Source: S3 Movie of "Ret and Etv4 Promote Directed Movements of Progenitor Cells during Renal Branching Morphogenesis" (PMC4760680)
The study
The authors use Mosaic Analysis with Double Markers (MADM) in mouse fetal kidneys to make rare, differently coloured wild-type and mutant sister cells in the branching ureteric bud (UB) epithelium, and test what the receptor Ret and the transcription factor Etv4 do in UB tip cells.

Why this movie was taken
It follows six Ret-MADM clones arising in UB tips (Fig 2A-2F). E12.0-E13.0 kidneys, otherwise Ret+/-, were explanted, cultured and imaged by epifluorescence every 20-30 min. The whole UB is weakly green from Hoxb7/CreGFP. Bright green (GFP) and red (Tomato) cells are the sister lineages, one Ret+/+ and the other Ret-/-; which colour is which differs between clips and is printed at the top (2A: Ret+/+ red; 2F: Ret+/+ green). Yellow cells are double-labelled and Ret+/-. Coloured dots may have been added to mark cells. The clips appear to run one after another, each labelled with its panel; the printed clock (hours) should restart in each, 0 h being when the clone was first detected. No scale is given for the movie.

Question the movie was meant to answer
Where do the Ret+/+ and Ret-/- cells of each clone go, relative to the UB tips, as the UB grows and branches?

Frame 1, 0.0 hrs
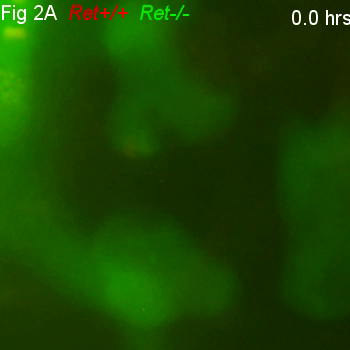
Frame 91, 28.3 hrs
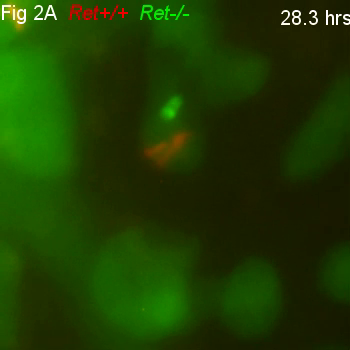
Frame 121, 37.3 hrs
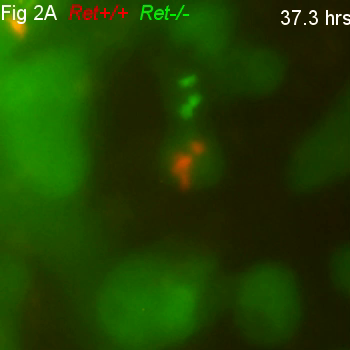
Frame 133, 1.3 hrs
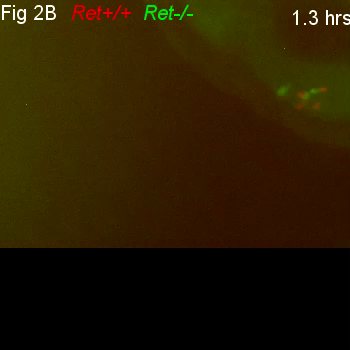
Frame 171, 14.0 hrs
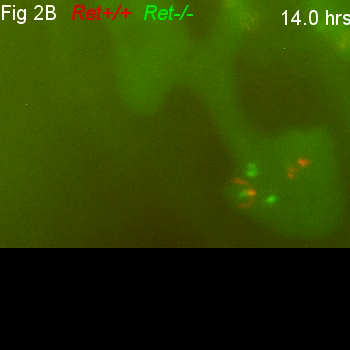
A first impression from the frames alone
Mutant cells form an arch across the neck, converge, then line up along the trunk. At 11.7-18.3 h the Ret-/- cells make an arch spanning the width of the ampulla neck. By 25-28 h they have drawn into one compact body, and by 32-37 h they lie in single file along the trunk. This order (wide, narrow, then axially stacked) is what convergent extension would give as an ampulla base becomes trunk. 2B looks similar: a central mutant cluster becomes a four-body chain by 38 h. The notes explain the separation mainly by trunk elongation; the convergence step suggests that local cell intercalation may help build the trunk. A tube turning relative to the camera, or a shrinking lumen, could mimic it.

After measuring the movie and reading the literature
Side-by-side sister cells line up as trunk narrows
In one of six filmed kidney-bud clones, two cells lacking the Ret receptor went from side by side to one behind the other as the bud narrowed into a tube, a change the authors already describe in a normal kidney; the cells blur together midway, so how they moved cannot be told.

When a kidney ureteric bud branches, some tip cells stay at the tip and others are left behind in the tubular trunk. In clone 2A the left-behind cells are Ret-/-. The first reader saw them arch across the neck, draw together, then line up along the trunk, and proposed convergent extension.

What cannot be shown comes first. There are no membranes and no depth, so neighbour exchange is untested. The two bodies also merge: no separate peaks can be found in frames 75-83, so the middle of the turn is one blob's shape, not two tracks. Transverse spread divided by tube width shows no trend, so the cells narrow no more than the tube does.

The start and end are nevertheless clear, in 1 of the 6 clones. One GFP body rounds up at frame 39 and is two bodies at frame 41. They are not a row across a neck; their centres are 12-21 px apart in a bud 42-49 px wide, and no separate neck exists there yet. While resolved, they swing by 32° between frames 61 and 73, reappear nearly axial, and end one behind the other. Overall the signal goes from about 80° to 8° to the trunk axis as the outline narrows from 47 to about 31 px and axial spread grows 2.5-fold. A third body appears at 117-119, probably by division.

Red Ret+/+ signal in the same ampulla turns in the same sense some hours later, so nothing marks this as a mutant behaviour. Elsewhere, 1 of 4 wild-type clones in S1 shows it well (1C: spread 9.1/5.3 to 25.5/2.4 px in ten hours), and 1 of 7 clones in S4 by eye. 2B is not a case: separate lineages meet at a junction.

Uniform stretch at the measured ratios would leave an 80° pair at 56°, which favours rearrangement, by inference. Convergence and extension is the best reading, about 0.5. The main rival is that sisters simply rotate around each other, which the source shows in wild type (Fig 6H), about 0.2. Tip roll is less likely because the green cells keep the same place across the outline, 0.56-0.59.

The source's Fig 1C legend already calls such a change "an apparent example of convergent extension", and a 2025 preprint images intercalation in narrowing trunks directly. What is left is one measured clone in which Ret-/- bodies take part. That would fit Ret deciding who leaves the tip but not how the trunk is built; one clone cannot establish it.

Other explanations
(a) The two sisters simply rotate around each other, with no net convergence. About 0.2. For: the source shows wild-type sisters rotating by >180° (Fig 6H); the 2A pair closes, merges and reopens. Against: the row stays axial and lengthens once the trunk forms.

(b) Tip roll or cells at different depths. About 0.12. For: both colours turn in the same sense; no z data. Against: the green centroid stays at 0.56-0.59 of outline width throughout, and the outline axis hardly turns. The matching position test for red failed (outline not found in early frames).

(c) Passive narrowing and lengthening. About 0.1. For: spread scales with tube width. Against: under-predicts the turn, not firmly.

(d) Division placement alone. About 0.05. Divisions begin the arch and end the row; the turn at frames 61-73 is gradual and resolved.

(e) Mutant-specific or imaging artefact. About 0.03. Against: red Ret+/+ signal and wild-type S1 cells do the same; thresholds and repeats checked.

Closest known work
PMC4760680 (source, opened): Fig 1C names the same staggered-to-linear change in wild-type trunk as apparent convergent extension. Differs: wild type, not quantified, not pointed out for Ret-/- cells.

PMC12710801 (alpha-parvin preprint 2025, opened by passages): 3D membrane imaging; control ureteric bud tubules narrow 50%, with rosette-based intercalation perpendicular to elongation and luminal mitosis. Differs: no Ret mosaic.

PMC7952641 (planar polarity review, opened by passages): rosette-based convergent extension in renal tubules (Lienkamp 2012) and Karner 2009.

PMC4167614 (Lienkamp 2012): tried, not in the open collection.

PMC4251826 (Drosophila renal tubule) and PMC5126096 (Celsr1/Vangl2): abstracts only.

Left as new: one clone in which Ret-/- bodies undergo the known change, with numbers.

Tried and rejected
- 2B as a second example: rejected.
- Mutant-only or neck-only effect: not supported; red turns too.
- In-plane rotation of the whole branch: rejected by outline axis.
- Threshold and repeated-frame artefacts: rejected.
- Tracking the two bodies through the turn: failed in frames 75-83. At the area threshold, green is one blob in 25 kept frames between 41 and 93, so the two-centre fit of a check there describes blob shape.
- Convergence beyond tube narrowing (spread/width ratio): no trend.
- Integrated green rises (about 11,400 to 20,500), so it cannot count cells.
- Red position in the outline: failed early.
- Script clock in a check runs about 1 h late at the end; printed clocks are used.

